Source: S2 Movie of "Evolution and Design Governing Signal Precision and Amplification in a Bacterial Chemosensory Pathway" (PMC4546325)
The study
The authors examine how the Frz chemosensory system of Myxococcus xanthus, a rod-shaped soil bacterium that moves on surfaces, is connected to its two motility systems (S-motility, driven by type IV pili, and A-motility). They compare wild type and mutants using phylogeny, development assays and single-cell tracking.

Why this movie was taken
It illustrates the single-cell assay and its automated tracking. Wild-type cells are in a glass microfluidic chamber coated with carboxymethylcellulose, a set-up meant for observing pilus-driven movement of isolated cells. The buffer contains 0.15% isoamyl alcohol, a chemical used to stimulate Frz signalling. 40X objective; cells appear dark on a light background; no fluorescent marker. Left panel: untreated movie. Right panel: same field with computed trajectories, one colour and one blue number label per tracked cell; the traces are already drawn in the first frame. Only cells staying in view for at least 10 min were tracked. One frame every 15 s for 30 min, played at 15 frames per second. No scale bar or clock is visible.

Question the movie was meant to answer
How do individual wild-type cells move on this surface, do they change direction, and can software follow them?

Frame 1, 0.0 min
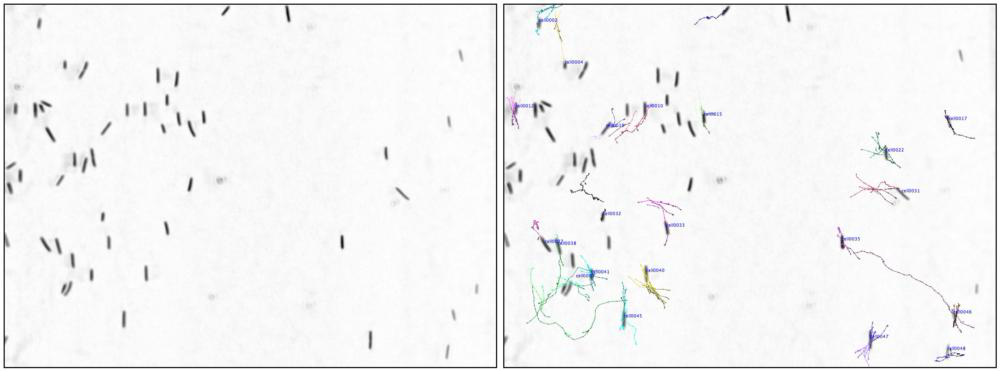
These are wild-type *Myxococcus xanthus*, rod-shaped bacteria whose two poles can exchange the roles of front and back. In S-motility, type IV pili extend from the leading pole, stick to the surface and retract, hauling the cell along its long axis. From other work, the small GTPase MglA marks the leading pole, and Frz signalling, through the receptor FrzCD and kinase FrzE, triggers its relocation to the opposite pole, so the cell reverses without turning around. Isoamyl alcohol stimulates this pathway (PMC6952110), and carboxymethylcellulose lets isolated cells move by pili, so the assay asks how often single cells switch polarity.

At the start most rods lie well separated, so many can be followed without neighbours pulling on them. Most share a similar orientation, probably left by flow during loading. Neither pili nor the leading pole can be seen, so one frame cannot tell which way a cell will go.

The traces, computed from frames still to be played, preview the behaviour: many cells fold their paths into compact fans of short runs, as expected from repeated reversals, while a few travel much farther. Without an untreated control, the movie cannot show how much of this is due to isoamyl alcohol.

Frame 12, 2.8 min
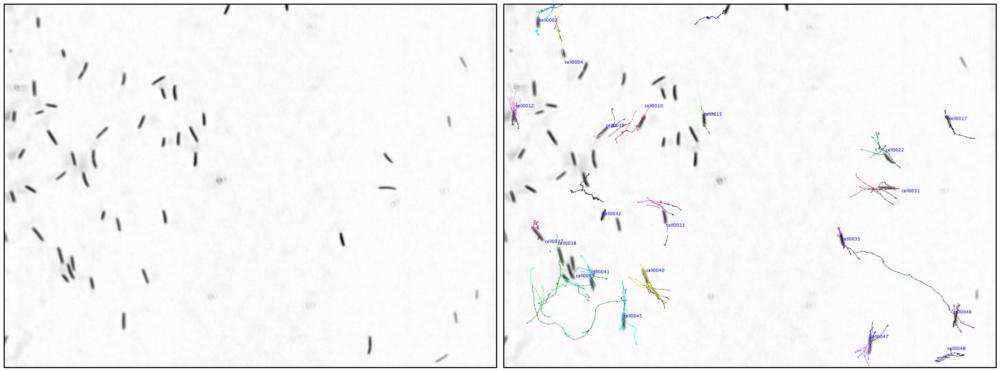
The cells are now switching direction. Cell 33 glides lengthwise one way for about a minute, nearly stalls until about 1.8 min, then backs out past its starting point. The untracked neighbour of cell 32 advances until about 1.5 min and then retreats. Neither rod swings around, so the former rear now leads, as expected if MglA and pilus activity change poles. The stall may be the time needed to dismantle one pulling pole and activate the other, but the proteins are not visible.

Cell 31 slides about one body length and pivots to a new angle, probably because pili anchored to one side pull the leading end sideways. Repeated turns like this would spread successive runs into the fans traced. Nearby cells move in opposite directions while cell 45 stays put, which argues against drift in the buffer. Because cell 33 ends near its start, net displacement hides reversals, which is why frame-by-frame tracking is needed.

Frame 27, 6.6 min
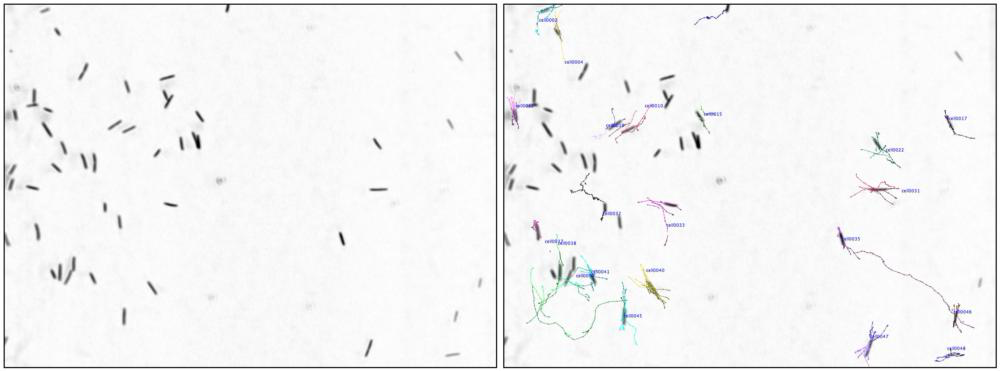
The cells keep switching their leading pole, some every couple of minutes. Cell 10 advances until about 4.0 min, then backs along its long axis past its starting point without turning around. The untracked neighbour of cell 32 switches twice, near 4.5 and 6.1 min, and cell 40 also shuttles back and forth. Unstimulated wild-type cells on agar usually reverse every several minutes in other work, so these short intervals fit Frz stimulation by isoamyl alcohol, though the surface differs too.

Cell 33 shows that a pivot and a switch can coincide. Between about 3.0 and 3.5 min it swings by almost 60°, then creeps about one and a half body lengths along its new axis with its former rear in front, and it reverses again near 6.2 min. Uneven pulling or sudden release of pili probably swings the body while the two poles exchange roles, so the new run starts on a new heading.

In the denser group, two cells meet by 4.0 min and remain in contact, ending nearly side by side. Pili can bind a neighbour's exopolysaccharide, so contact may now constrain their movement, making isolated cells the cleaner readout.

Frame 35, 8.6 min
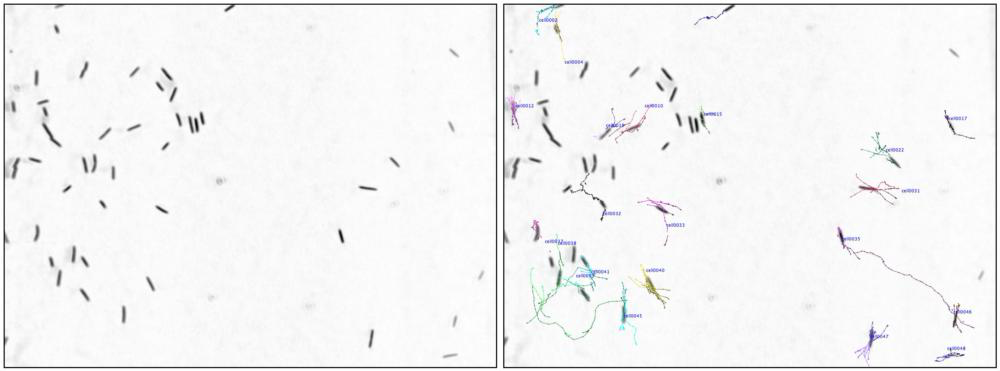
Type IV pili probably also tip a cell onto its end here. A rod left of cell 32's trace glides until 6.8 min; by 7.3 min the rod is gone and a small dark spot lies just ahead, which lengthens over the next minute into a rod on a different axis. This is probably one cell standing on its pole and then lying down again. In other work, *M. xanthus* cells tethered upright by their pili were seen in viscous cellulose medium. Landing at a new angle resets the heading.

Polarity switching continues, unsynchronised. Cells 31 and 40 turn back near 7.3 min and cell 33 near 7.7 min, while cell 22 advances throughout. Cell 32's untracked neighbour runs several body lengths, then backs up after about 8.3 min. Each cell evidently keeps its own timing despite the shared stimulus.

The touching cells in the dense group have separated into parallel rods, so their contact was weak or brief, less constraining than I suggested.

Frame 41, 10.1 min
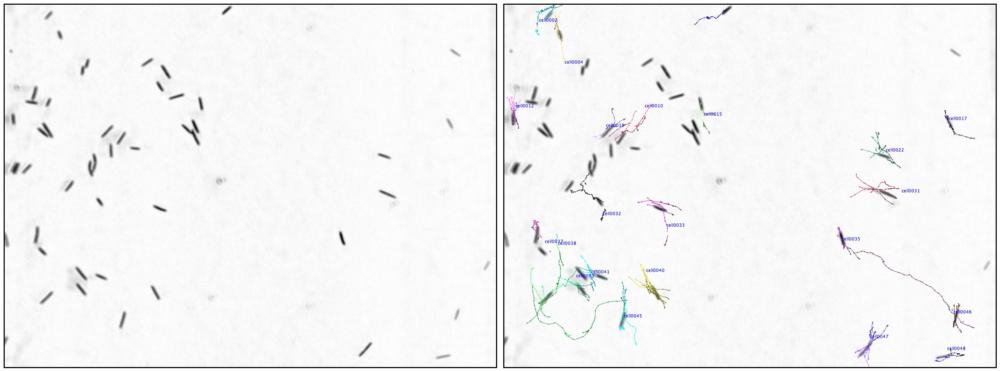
Cells 33 and 22 reverse again, this time within about half a minute of each other. Cell 33 moves forward until 8.8 min, hardly moves for about half a minute, then backs along its axis. Its previous reversal was near 7.7 min, so this cycle lasted under two minutes. The pause again fits a handover between poles, though its proteins remain unseen. Cell 22 leaves the outer end of its path and backs up after about 8.8 min, and cell 31, which had turned round near 8.6 min, stalls from 9.6 min.

Cells 31 and 47 show how pivots occur: each is visibly bowed at 9.3 min, then lies straight on a new axis by 9.6 min. The cell body is flexible, so one end is probably pulled sideways while the rest stays attached, and the rod then straightens.

Rods in the crowded area touch again. One swings against its neighbour and stays in contact to 10.1 min, and the previously parallel rods now meet at an angle. Contact is therefore recurrent there, more than my last note allowed. Cell 35, with no near neighbours, barely moves.

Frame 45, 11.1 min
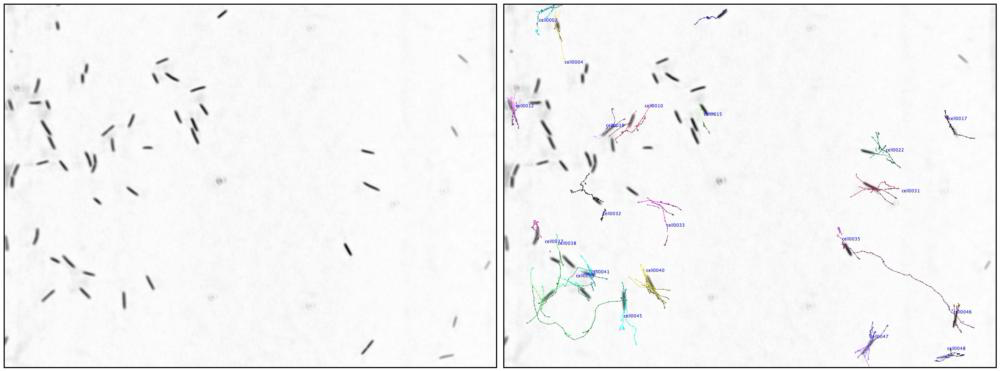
Touching cells are now pulling themselves apart, so contact does not stop pilus-driven movement. In one crowded pair, a rod slides along its neighbour from side-by-side to end-to-end between 10.3 and 10.8 min, and a small gap opens by 11.1 min. Nearby, a rod moves toward a darker cluster until 10.3 min, then backs away without turning around. Contact could have prompted that reversal, but isolated cells reverse too. Another rod pivots sharply within 15 s, probably through uneven pilus pulling or release, then glides off along its new axis.

Cell 33 keeps the polarity it took up around 9.3 min, so its run lengths vary. It bends its heading and passes beyond its drawn trace, which evidently covers only part of the movie, so later reversals would go uncounted.

Cell 35, nearly still before, now creeps almost a body length along its axis, opposite to cells 22 and 31. Its stillness was therefore temporary, and uniform drift cannot explain these movements.

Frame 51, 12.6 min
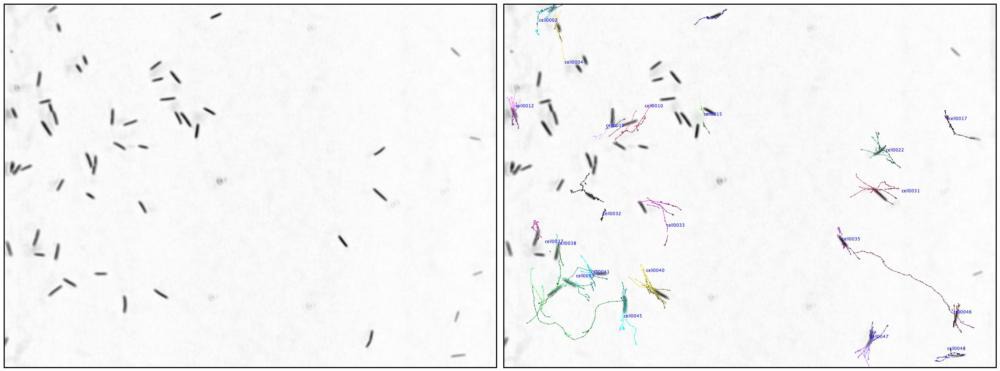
Several cells switch their leading pole within about half a minute of each other. Cells 31 and 33 run one way, stall near 11.3 to 11.6 min, then back out along their axes; cells 22 and 35 turn back just before and cell 40 at about 11.6 min. Timing is therefore not always scattered between cells. This could be chance, since frequent reversals will sometimes coincide, or a shared disturbance in the buffer. Passive drift is unlikely because cell 35 retreats opposite to cells 31 and 33, and cell 47 advances until about 12.1 min before retreating.

Cell 33's latest run lasted roughly two minutes. After reversing it bows, then straightens on a steeper axis, so pilus pulling at the new front probably also steers it.

Neighbours behave differently. Near cell 38, two rods align side by side at 11.3 min, then one swings away within 15 s, whereas another touching pair stays in the same V throughout. Contact is thus sometimes brief and sometimes holds; stickier surface polysaccharide or inactive pili could explain the static pair.

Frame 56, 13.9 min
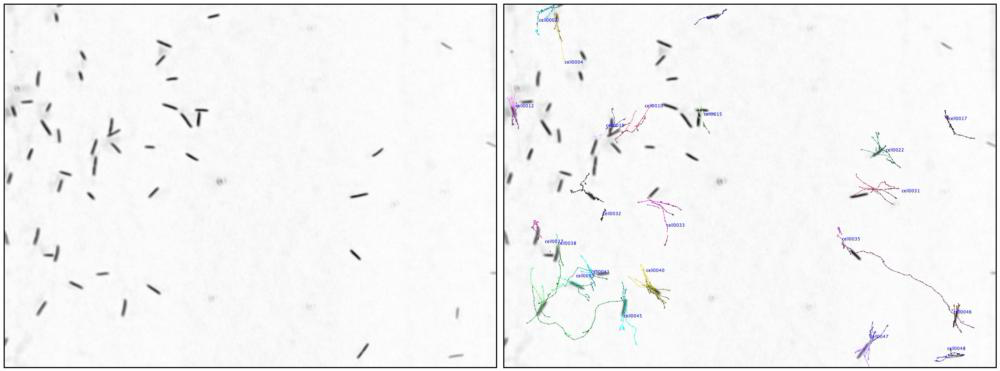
Pili probably tip another cell onto its end here, faster and more clearly than the one near cell 32. In the dense group, a rod lies flat at 13.4 min, appears as a compact dark spot at 13.6 min, as expected if viewed end-on, and lies on a different axis by 13.9 min. Standing and landing thus take only about 30 s, strengthening that earlier interpretation.

The V-shaped pair I called static loosens after 13.1 min and slides nearly end to end. Permanently inactive pili therefore no longer fit; a temporary hold, perhaps by surface polysaccharide, does. Another rod leaves its neighbours and travels several body lengths, curving as it goes, while two others draw into a new V.

Cell 31 backs up after about 12.9 min, roughly 1.3 min after its last switch, and swings onto a flatter axis. Cell 35 meanwhile advances in the opposite direction, again arguing against drift. Cell 33 stalls, pivots sharply by 13.1 min, then moves off about a body length along its new axis with its former rear in front. As in its first pivot, the swing and the exchange of poles come together.

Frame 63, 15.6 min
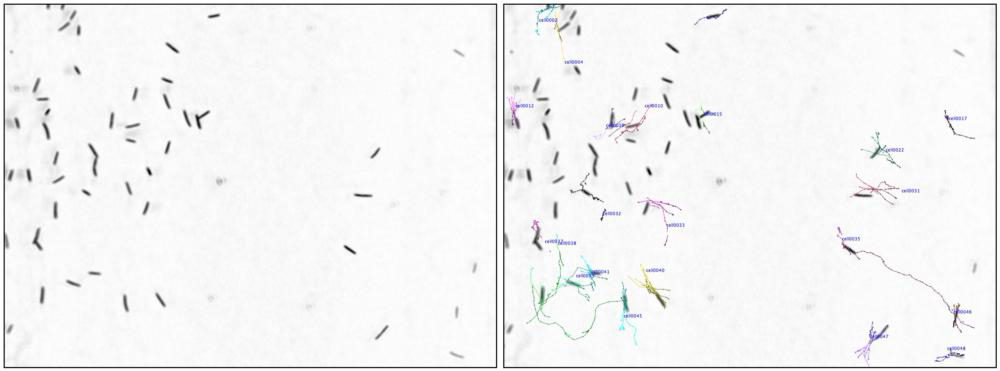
Standing up is now a recurrent behaviour, caught in stages. In the dense group, one rod foreshortens by 15.1 min, is a round dark spot at 15.4, seen end-on, and is a short rod again at 15.6. A second shrinks to a spot by 15.1 min and lies full length on a steeper axis at 15.6. Pili probably hold one pole while the rest of the body loses its grip. Tracking a flat outline could fail at such moments, which might break up trajectories.

Switching is not obligatory: one rod travels several body lengths, passing the end of a touching pair without turning back, then shortens and darkens, perhaps starting to tip. Cell 31 moves outward until about 14.5 min, then backs up, about 1.4 min after its last switch. Cell 47 advances, bowing on the way.

The recent V separates within a minute, while an end-to-end pair stays joined and kinks at the junction, so contact there holds but remains hinge-like.

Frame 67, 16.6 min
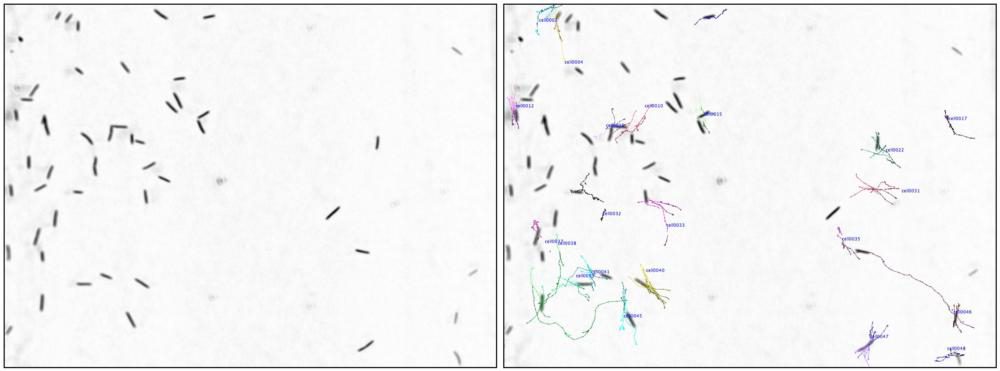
Tipping proves reversible and can repeat in one cell: the rod I suspected of starting to stand is end-on by 15.9 min, partly lowers onto another axis at 16.1, rises again at 16.4 and lies nearly flat by 16.6. Pili at the pole holding the surface probably rework their grip several times before the body settles, so one episode can redirect the cell more than once.

The end-to-end pair lets go. It straightens, then a gap opens by 16.4 min and widens as the upper rod bows away, so the hinge was another temporary hold. Near cell 10, a new contact forms: a rod glides into its neighbour's side by 16.4 min, then the two make a corner, without an obvious reversal. Another rod runs several body lengths toward that group.

Cell 31 turns back again at about 15.6 min, a little over a minute after its last switch, then runs about two body lengths, turning as it goes and leaving its drawn trace. Cell 35 creeps the opposite way.

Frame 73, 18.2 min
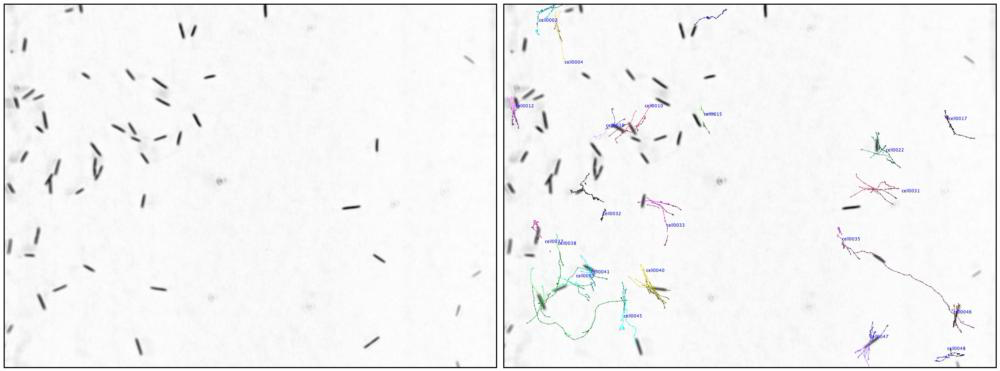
Cell 31 reverses again. It stalls from about 16.9 to 17.1 min, pivots to a flatter axis by 17.4, then moves back the opposite way. About 1.3 min have passed since its last switch, so since 11.6 min it has turned at nearly regular intervals of 1.2 to 1.5 min, as expected if stimulated Frz signalling flips the polarity over and over. Turning during the stall suggests that pili still pulled unevenly while the poles changed roles. Cell 35 creeps steadily on, with no switch.

Pairs keep forming and breaking. Beyond cell 2, two rods converge, touch by 17.6 min, then within 15 s after 17.9 lie apart on steep axes, probably as tensed attachments let go. Near cell 10 the corner opens. One rod slides away to lie beside a bowed neighbour, while its former partner meets a third cell, crosses it and separates by 18.2. Contact therefore redirects cells without trapping them.

Beyond cell 12, a rod peels off its neighbour, stands end-on at 17.6 and tilts down by 17.9, so tipping can also follow contact.

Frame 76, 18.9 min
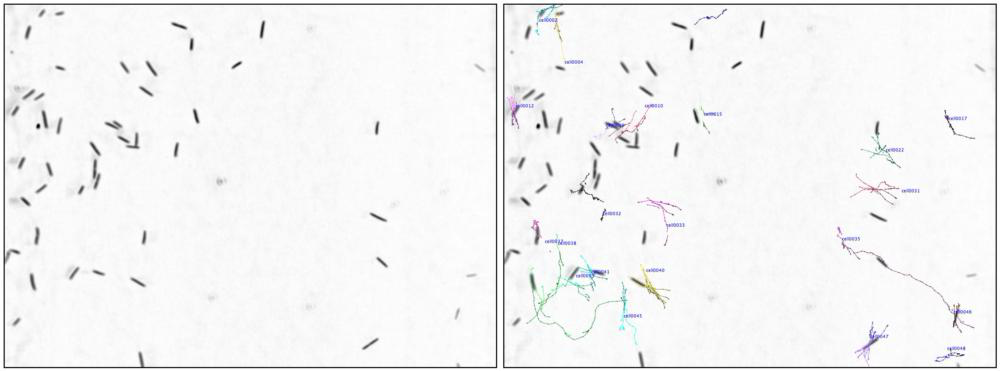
Cell 33, with no neighbours in reach, now tips, so standing up does not need contact. Already beyond its trace, it swings at 18.4 min, is an end-on spot about one and a half body lengths farther on at 18.7, and lies flat again by 18.9. It covers that distance in one 15 s step, probably because pili keep hauling it from one pole after the body has lost its grip. In the dense group, the rod that stood earlier beyond cell 12 rises again in the same place by 18.4 min and is still upright at 18.9, so the 30 s stand I described earlier is not a fixed duration.

Near cell 10, three rods meet end to end at 18.7 min. By 18.9 one has detached and the others form a corner, while a fourth slides alongside an outer neighbour. The V-shaped pair near cell 32 slides nearly end to end, and another pair separates, so contacts remain temporary.

Cell 31 continues its run without reversing, pivoting between 18.4 and 18.7 min.

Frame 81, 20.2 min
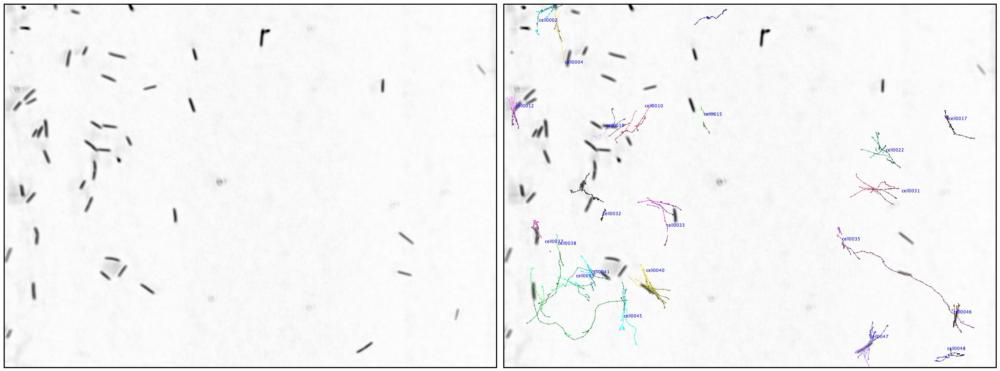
Steady runs are starting to replace reversals. Cell 31 has advanced since about 17.1 min without a switch, already twice its earlier interval, while cell 22 runs about three body lengths in another direction and a rod beyond cell 33 covers several body lengths. Moving cells still had the same end in front a minute later in about 60% of comparisons here, against about a third during the first 18 min. Their different headings exclude flow as the cause. A weaker Frz signal, through adaptation or loss of isoamyl alcohol, could explain the change, but neither is visible.

Contact can be followed by tipping. The rod nearest the top-centre cell glides to its lower end by 19.4 min and keeps touching at 19.7. By 19.9 it is an end-on spot beside the neighbour's other end, and at 20.2 it lies across that tip. Pili probably pulled it along or around the neighbour, which barely moves, while its body lost hold of the surface. Near cell 10, two rods cross by 19.9 min, then part, and one is end-on at 20.2.

Other contacts again last about half a minute: two rods close a V by 19.4 min and have separated by 20.2.

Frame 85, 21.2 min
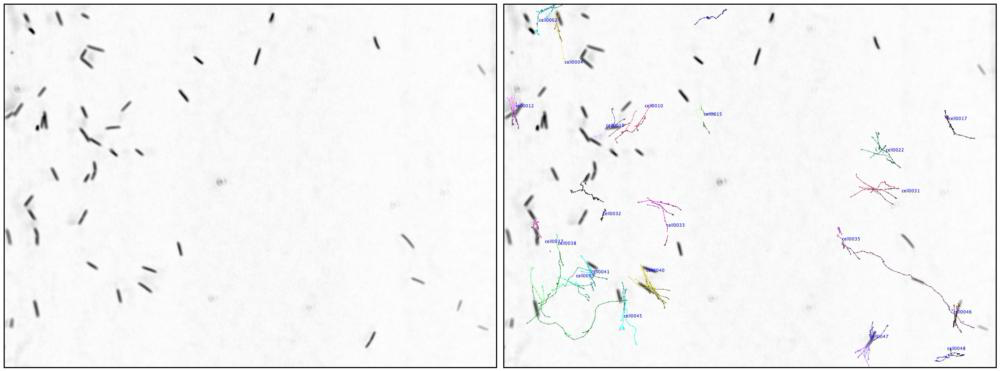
Tipping varies in both duration and outcome. The top-centre rod that had ended across its neighbour's tip pulls free by 20.7 min, becomes a pale, blurred patch at 20.9, and by 21.2 lies flat farther away on a steep axis. Contact may have started this sequence, but the blur comes after release, probably because the body lifts off and sways while pili hold one pole. Near cell 10, the rod that was end-on at 20.2 lowers by 20.9 and then swings to a new axis. Beyond cell 12, the rod that stood twice before rises again by 20.4 and stays mostly upright through 21.2. An isolated faint rod near the far edge shrinks to a spot at 20.9, then returns to almost its original axis, so standing does not always redirect a cell.

Three rods clustered near cell 41 disperse in different directions, one gliding over two body lengths toward cell 40. Such independent movement argues against local flow. The rod near cell 33 runs until 20.9 min and then stalls; whether it will reverse is not yet visible. Few cells reverse now: a minute later, moving cells still had the same end in front in about 70% of comparisons.

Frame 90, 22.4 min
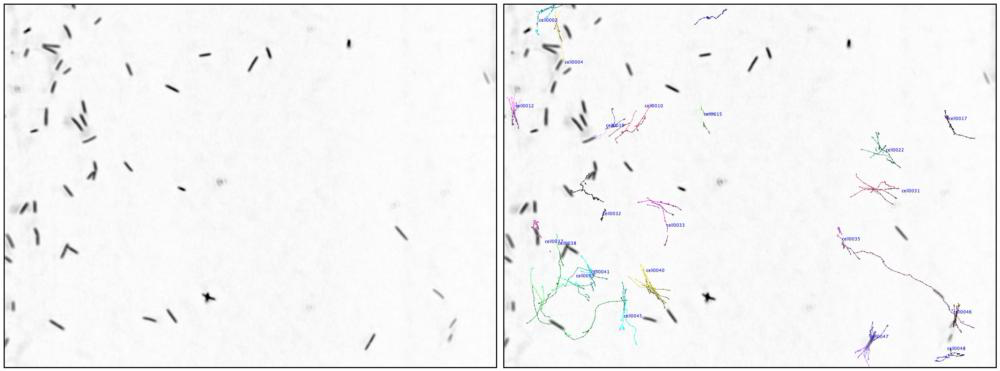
Pilus-driven movement continues even while two cells touch. The rod that had stalled near cell 33 meets another by 21.7 min. Their V folds shut, and the pair shifts more than two body lengths before crossing by 22.4, so one cell is probably hauling the other or both are pulling. The contact hides whether the stall would have become a reversal. Near cell 12, two rods close together, slide end to end by 21.9 and then part.

Switching is now rare but not lost. Cell 31 ends a run of about four minutes by backing up after about 21.3 min, roughly three times its earlier interval, while cell 35 keeps going the opposite way, against drift. Moving cells overall still had the same end in front a minute later in almost nine of ten comparisons.

Standing spans a wide range of times. The cell beyond cell 12 has stayed upright or foreshortened since about 20.4 min, over two minutes, tilting one way and another without lying flat. A top-centre rod is end-on at 21.7 and flat on a new axis 15 s later. Below cell 10, a rod stands at 21.4 to 21.7, then lands and swings again. Cell 22 glides, pivots and tips by 22.2. How firmly pili hold one pole probably sets the duration.

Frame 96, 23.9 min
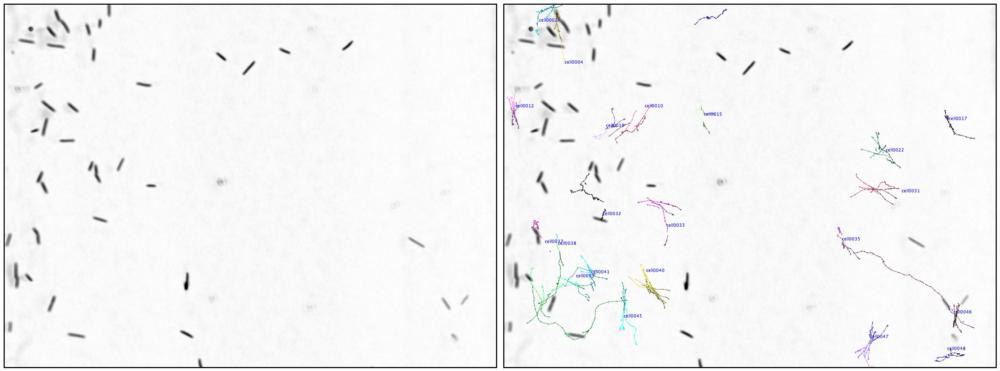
Separation of two crossed cells is now accompanied by tipping in both. The pair beside cell 40's trace is apart by 22.7 min, one cell a spot and the other foreshortened. Both lie flat by 23.4, shorten again at 23.7, and are back in line, touching, by 23.9. Pili may still reach between them, drawing them together again, though a chance re-encounter is possible.

The V near cell 38 opens by 22.7 min and its rods leave in opposite directions. One covers about four body lengths before meeting another cell's end, so pilus-driven runs soon resume after release.

Isolated cells keep reorienting without contact. Cell 22 stays foreshortened from 22.2, is end-on at 23.2 and flat by 23.4 min. A rod above cell 32 foreshortens and swings through several headings from 22.7 to 23.4 min before settling, probably as pili regrip around one pole. Cell 31, now beside cell 35's trace, instead stays flat: it turns back near 23 min, bows at 23.7 and straightens at a shallower angle, a sideways-pull pivot. Cell 47 glides out of view, showing how cells can escape tracking.

